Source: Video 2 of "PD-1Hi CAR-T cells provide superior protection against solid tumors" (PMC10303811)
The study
The authors make mouse CD8 T cells carrying a HER2-specific chimeric antigen receptor (CAR), sort them by surface level of the inhibitory receptor PD-1 (top and bottom 20%), and compare how the two groups behave in culture and in tumour-bearing mice.

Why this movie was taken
It puts both sorted groups in the same field with target cancer cells, B16 mouse melanoma cells expressing human HER2, on a surface coated with ICAM-1 and the chemokine CXCL12. Red: PD-1 high CAR-T cells. Blue: PD-1 low CAR-T cells. Green: cancer cells, plated a day before imaging. The colours are CellTrace dyes that label whole cells; they do not report PD-1 level, activity or death. Single panel, fluorescence over a grey transmitted-light image, 10x objective at 37°C, one image every 30 s. The printed clock (h:mm:ss) runs from 0:00:00 to 2:00:30. A scale bar is at lower left, without a printed length.

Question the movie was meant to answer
How do the red and blue T cells move and interact with the cancer cells over two hours, and do the two groups differ?

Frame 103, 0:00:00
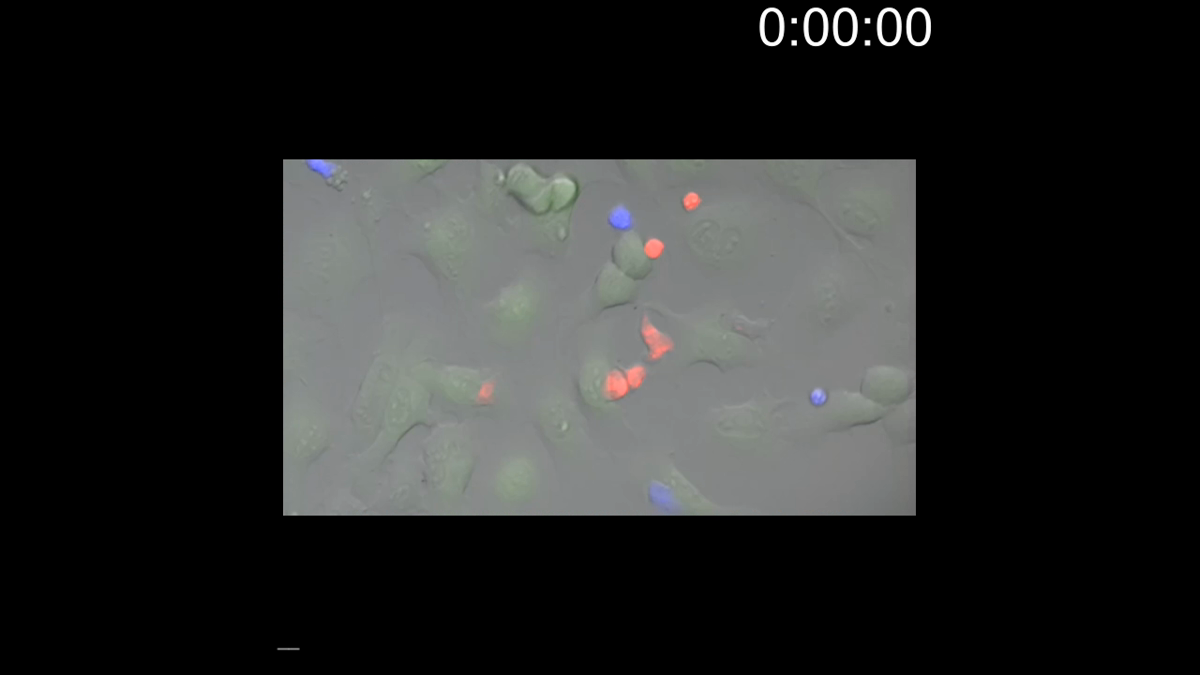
CAR-T cells are searching for melanoma cells on a surface that supports crawling: LFA-1 on the T cell grips the coated ICAM-1, while CXCL12 acting through CXCR4 promotes polarity and motility. When the CAR binds human HER2 on a B16 cell, T cells typically slow, spread and build a synapse through which perforin and granzymes can be delivered. PD-1 can restrain this signalling if the target displays PD-L1, but activation also raises PD-1, so a high level may mark recently stimulated cells as well as inhibited ones. Mixing both groups lets them face the same targets.

Most melanoma cells are spread flat and adherent, as expected a day after plating. A few are rounded, some in pairs, which could reflect division or weak attachment; one frame cannot show whether T cells caused it. About six PD-1 high and four PD-1 low cells are visible, too few for firm comparison. Both groups include compact, round cells and elongated ones, probably polarised for crawling. Several PD-1 high cells already touch or overlie targets, including two side by side at one melanoma cell and a round one against the central rounded pair. A PD-1 low cell sits at the tip of that same pair. Whether these contacts are synapses or chance encounters depends on how long they last.

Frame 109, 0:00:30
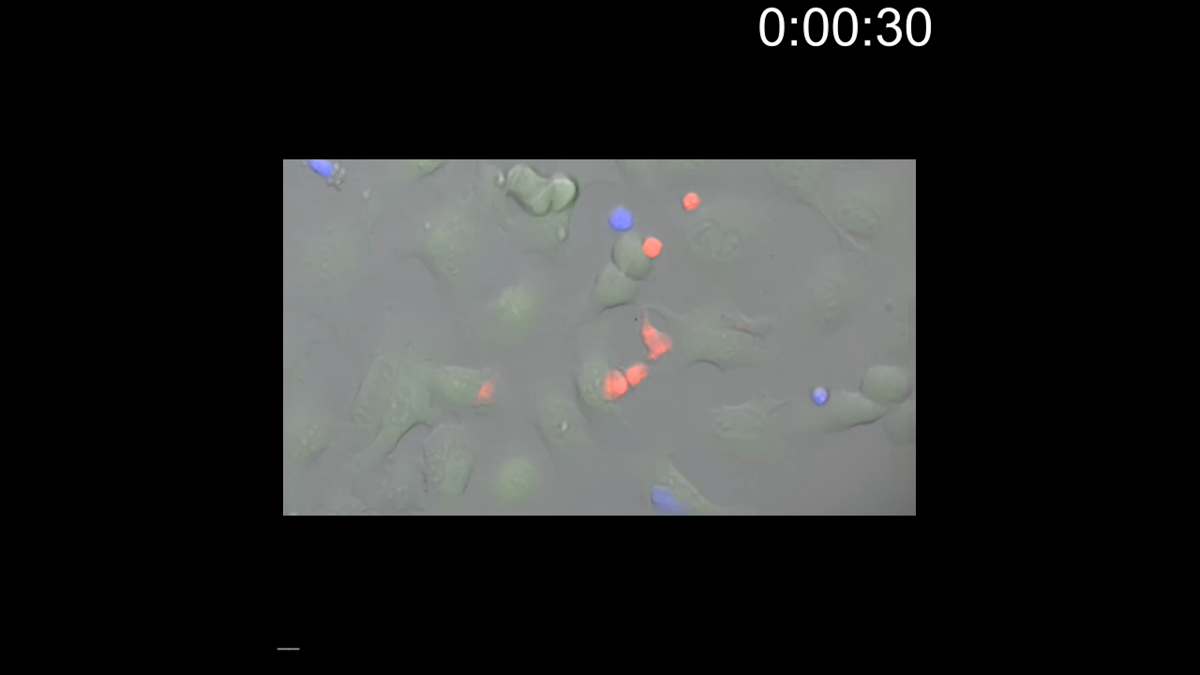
Both T-cell groups are remodelling their shape more than they are travelling, as expected for cells driven by a fast actin cortex over only 30 s; no cell moves as much as its own diameter. The clearest shift is in the PD-1 low cell beside the lower melanoma cell, which stretches and slides a fraction of its length along the target's edge, probably crawling through LFA-1 grip on ICAM-1. The elongated PD-1 high cell draws out a thinner tip at one end, either a trailing uropod or a probing protrusion; net movement will decide which. Of the two neighbouring PD-1 high cells, the smaller elongates slightly away from its partner.

At the central rounded pair, the PD-1 high cell stays attached and turns from round to slightly angular, which could be early spreading on the target but is too small a change to call a synapse. The PD-1 low cell at the tip hardly changes. No melanoma cell visibly responds, and one interval cannot separate the groups.

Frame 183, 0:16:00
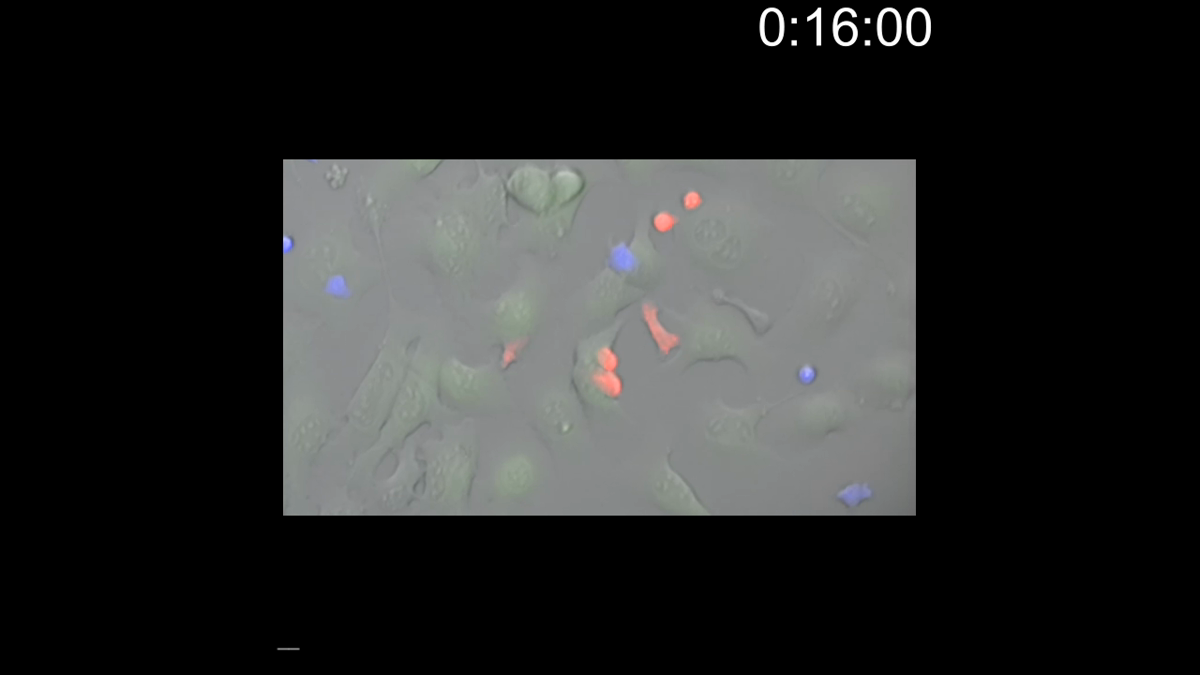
The CAR-T cells now split into cells that stay with a target and cells that keep searching, and both PD-1 groups contain each kind. The PD-1 low cell beside the lower melanoma cell lets go and crawls about eight body lengths along the edge of the field, while another enters from the side and migrates over the melanoma layer. The faint PD-1 high cell also leaves its melanoma tip and crosses nearly three body lengths of open surface. A translucent, barely dyed cell with a trace of PD-1 high dye draws itself into a rod and separates from the melanoma cell under it, probably a weakly labelled T cell. The round PD-1 low cell wanders back and forth, ending about one and a half diameters away without a visible front, which suggests weak adhesion.

At the central pair, the PD-1 high cell detaches within minutes, so its earlier angular shape was not the start of a stable synapse. The PD-1 low cell instead moves onto the target and spreads, suggesting firmer engagement. The two neighbouring PD-1 high cells gather on one melanoma cell and remain there, as CAR-driven arrest would predict. The elongated PD-1 high cell changes shape without travelling.

The central and right-hand rounded melanoma pairs flatten, which favours respreading after division over T-cell injury. No target visibly dies.

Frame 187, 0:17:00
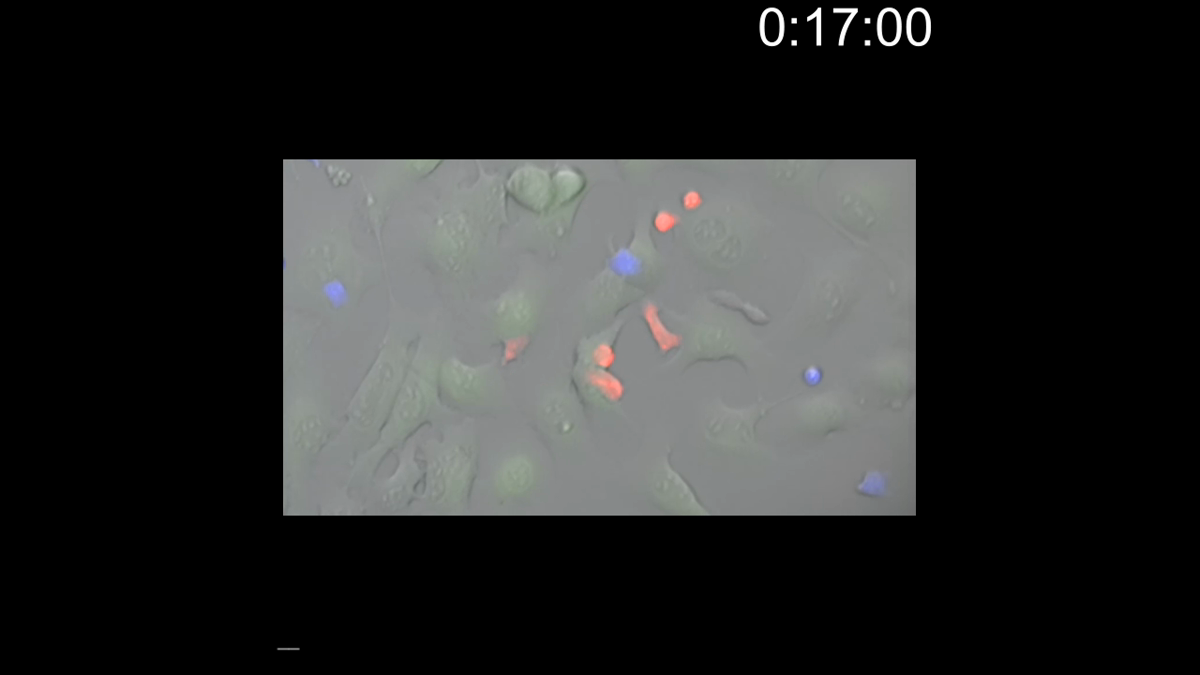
The T cells stay divided between arrest and search over this minute, and the clearest mover is still a PD-1 low cell. The one near the lower corner pulls in its irregular protrusions, becomes a compact wedge and crawls about one body length. That fits a motility cycle in which actin extends the front and myosin contracts the rear, though neither is labelled. Another PD-1 low cell slips out of the field on the opposite side.

The two PD-1 high cells hold the same melanoma cell but keep remodelling, one rounding up while the other lengthens across the target. Arrest is therefore not rigidity, and they may be probing or adjusting their contacts. The central PD-1 low cell also stays on its target. The elongated PD-1 high cell remains almost fixed between melanoma cells, so its shape alone is not evidence of migration.

The round PD-1 low cell shifts under half its diameter without a visible front, suggesting drift or weak adhesion. No melanoma cell visibly rounds up or blebs.

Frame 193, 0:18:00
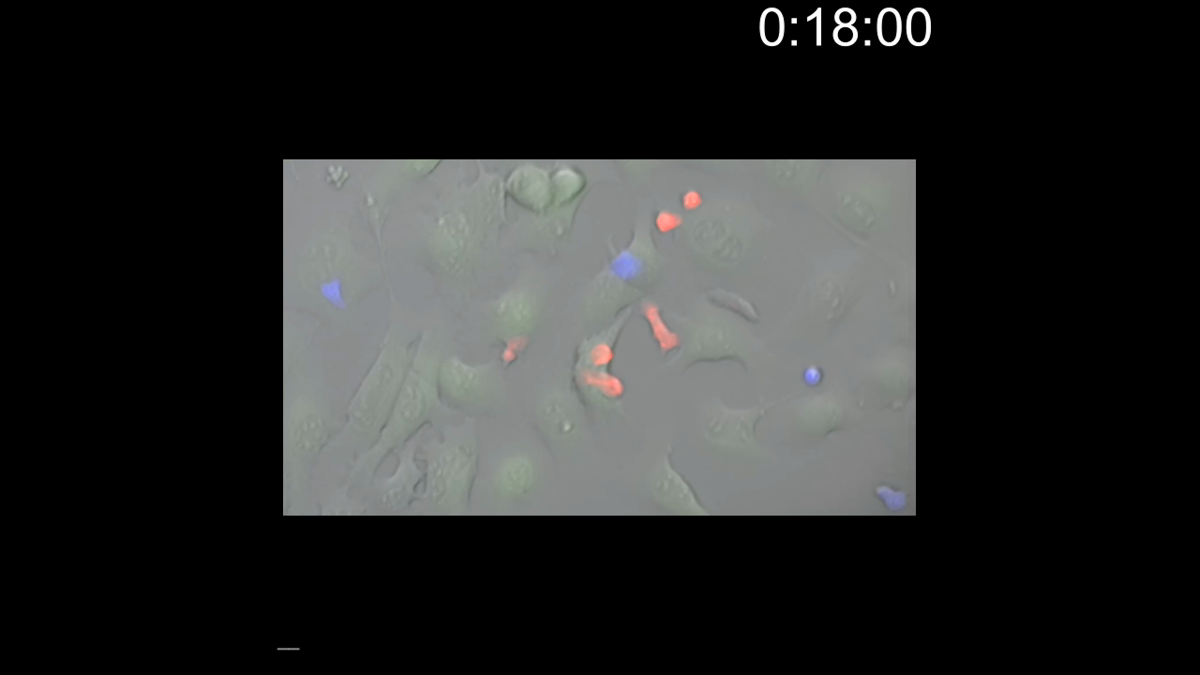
The split between arrested and searching T cells holds, and the clearest traveller is still the PD-1 low cell near the lower corner. It advances about another body length but turns by roughly 60°, and it changes from a wedge to an elongated cell with a lobe behind, as expected when the front extends before the rear is pulled in. It keeps a clear front and rear through the turn, so it steers without losing polarity. The PD-1 low cell on the opposite side draws out a tapered end but hardly travels, so it may be repolarising.

PD-1 high cells mostly remodel in place. The pair keeps its shared target while the lower cell stretches further across it. The fainter cell beside another melanoma cell narrows into two lobes, probably constriction rather than division in so short a time. Another extends a blunt tip toward a nearby target.

The central PD-1 low cell stays engaged, so arrest is not unique to either group. The round one shows no net movement in this minute. No target visibly dies.

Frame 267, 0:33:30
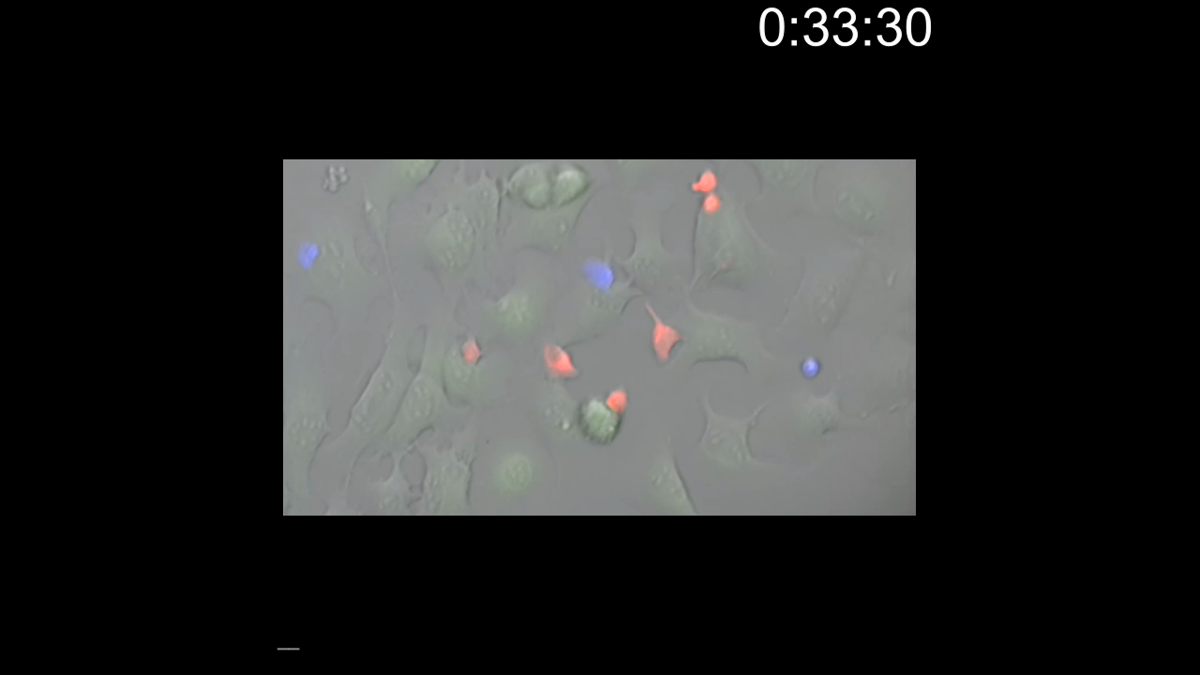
The melanoma cell shared by two PD-1 high cells now collapses, the first clear sign of target injury. It withdraws its upper extension by about 0:20:00, blebs at the end away from the T cells from 0:22:00, and is round by about 0:27:00. Granzyme-driven apoptosis is the likely cause: caspase-cleaved ROCK1 drives actomyosin contraction and blebbing (PMC11139034). Blebbing this heavy makes mitotic rounding less likely. The target keeps its dye, so it has not visibly lysed. One PD-1 high cell detaches by about 0:28:00, while the other stays attached, so which one delivered the hit is unclear. The detached one settles against the tail of the central melanoma cell by 0:33:30.

The upper two PD-1 high cells travel together to another melanoma cell, which has two adjoining nuclei. Between 0:30:30 and 0:32:30 its nuclear outlines dissolve and its side begins to pull in, as entry into mitosis would do, although T-cell damage could also break the nuclear envelope. The weakly dyed T cell crawls onto the opposite edge of this target at the same time.

The central PD-1 low cell shifts along its target, which stays flat, so long contact alone does not ensure killing. The lower-corner PD-1 low cell leaves the field, another crosses its upper edge, and the one on the opposite side settles on a spread melanoma cell. One kill cannot rank the groups.

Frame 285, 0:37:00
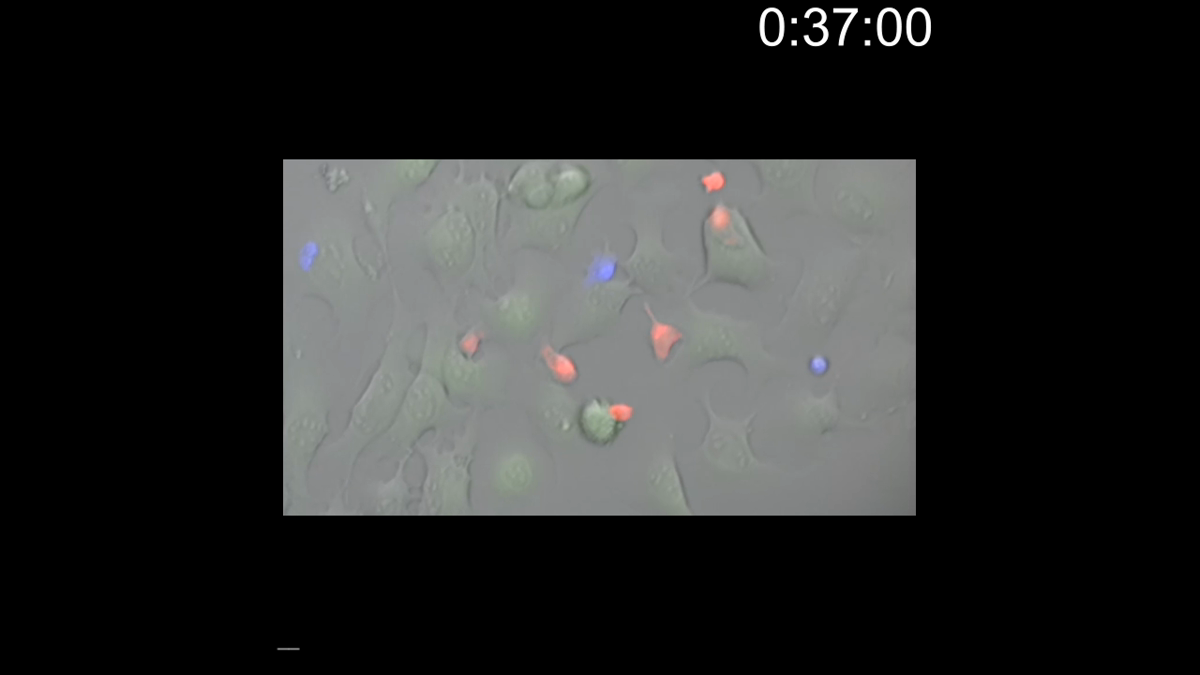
The second melanoma cell keeps contracting, and entry into mitosis now explains it at least as well as attack. Its nuclear outlines had already gone when its sides began to draw in, and by 0:34:30 its borders are sharp and thick, with a thin tail still anchoring it. Neighbours show no such change, so a focus shift is unlikely. As the two upper PD-1 high cells separate, the lower one moves onto the target's tip and the other stays behind without contact. T-cell damage remains possible, because cytotoxic T cells can rupture the nuclear envelope of B16 cells and many of those cells recover (PMC8410835); the target has neither rounded fully nor blebbed.

The small patch of PD-1 high dye inside the target's outline belongs to the weakly dyed T cell. It entered at the opposite edge and now crosses the target toward the PD-1 high cell at the tip, with its translucent body visible around the patch.

The first injured target stays rounded, blebbed and dye-filled. Its PD-1 high partner shifts around its side but does not let go, so release lags behind target collapse.

The central PD-1 low cell narrows while its target stays spread. The round one moves about half a diameter, then partly returns, which argues against directed crawling.

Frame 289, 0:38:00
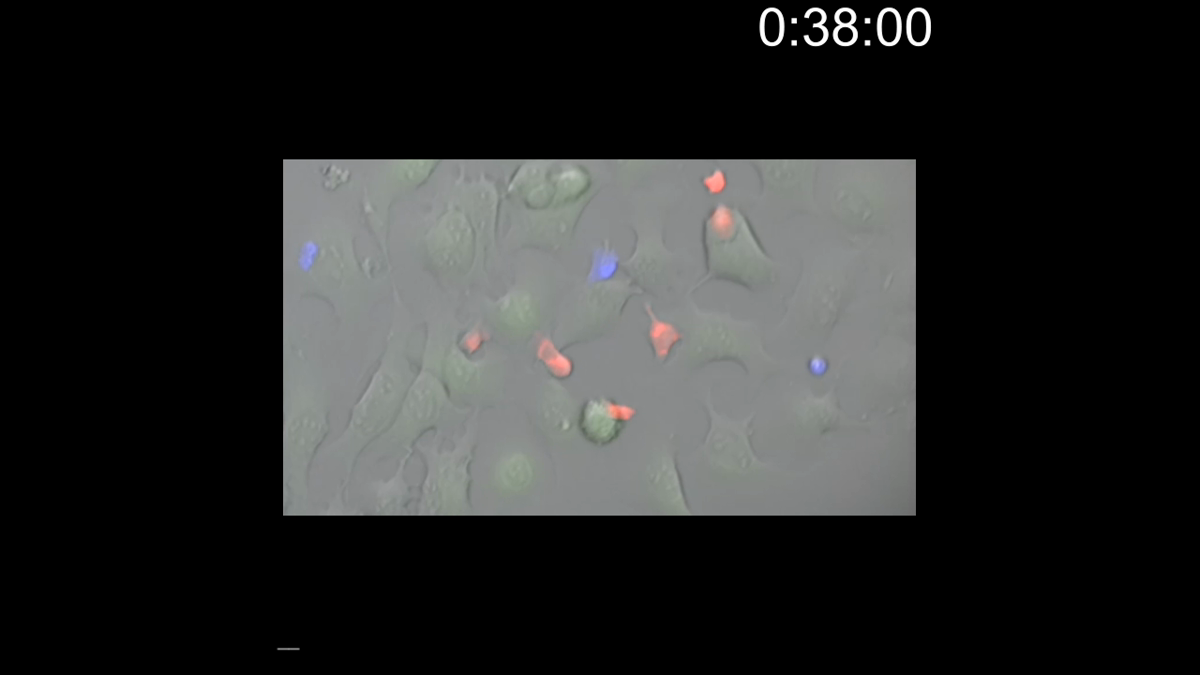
The weakly dyed T cell reaches the PD-1 high cell on the contracting melanoma cell. Its dye patch, separate inside the target's outline at 0:37:00, becomes a rounded front just beneath the PD-1 high cell by 0:37:30 and merges with it by 0:38:00. The broad, moving outline around the patch fits a whole T cell crawling over or under the target rather than a fixed contact. The target keeps its thick borders and anchoring tail but neither rounds further nor blebs, so lethal injury remains unproven and mitotic rounding remains open. The other upper PD-1 high cell still has no contact.

At the first injured target, the PD-1 high cell stretches outward while one end stays attached, perhaps beginning to detach. The PD-1 high cell up and to its left, still against the tail of the central melanoma cell, edges toward its broad, faint end, suggesting that this is the leading lamella and the bright, blunt end the rear.

The central PD-1 low cell fans out with finger-like projections while its target stays spread. Both groups therefore touch the central melanoma cell, at opposite ends.

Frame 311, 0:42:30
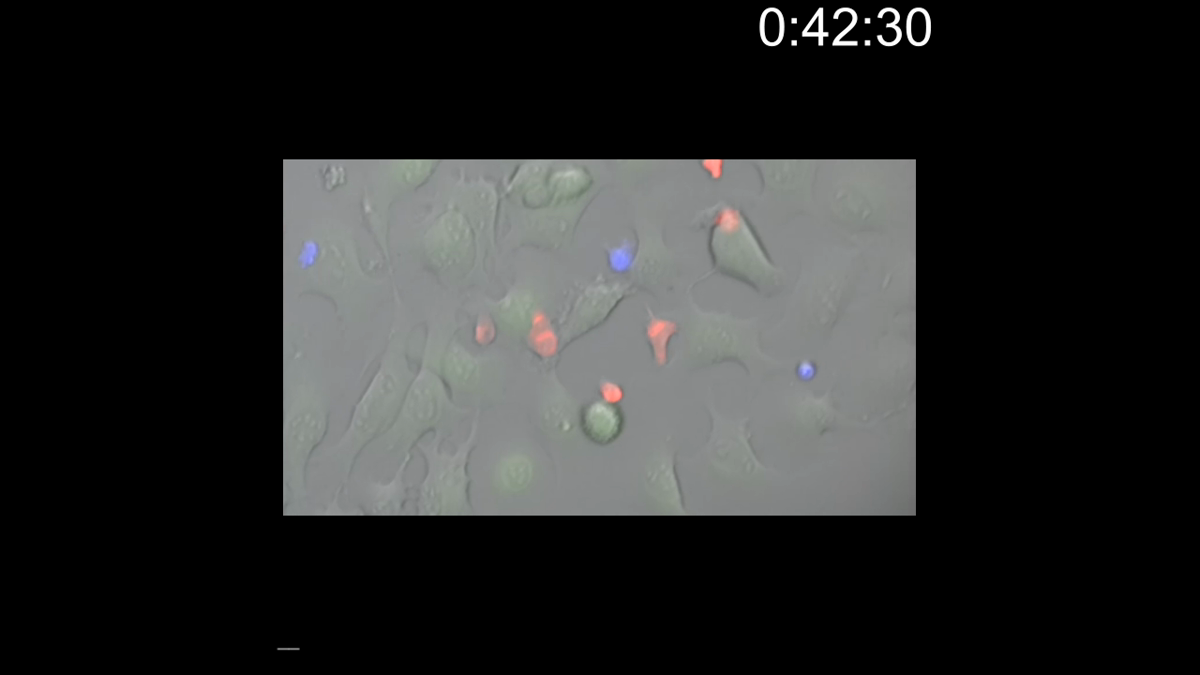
The central melanoma cell, touched by a PD-1 low cell for more than 25 minutes, now shows injury. Its sides draw in from about 0:40:30, fine granules line its margin by 0:41:30, and by 0:42:00 its borders thicken and its upper edge becomes ragged and bleb-like. The PD-1 low cell pulls in its fingers, rounds up and slides toward the neighbouring target as this happens, so a delayed lytic hit is likely. Attribution is uncertain, because a PD-1 high cell has been against the target's opposite tail since at least 0:33:30 and now moves up beside it, broad, faint end first, supporting the earlier guess that this is the lamella. In other B16 cultures, sublethal hits from several T cells add up to killing (PMC8410835), so both could have contributed.

The second target narrows along its long axis. The translucent, ruffled material that appears beside the PD-1 high cell on its tip from about 0:40:00 is probably the weakly dyed T cell emerging after crossing, not target blebbing, so it does not argue for injury.

At the first target, the PD-1 high cell does not leave but swings around the surface and compacts, keeping a narrower contact. The target's surface smooths while it keeps its dye, so blebbing has probably subsided without visible lysis.

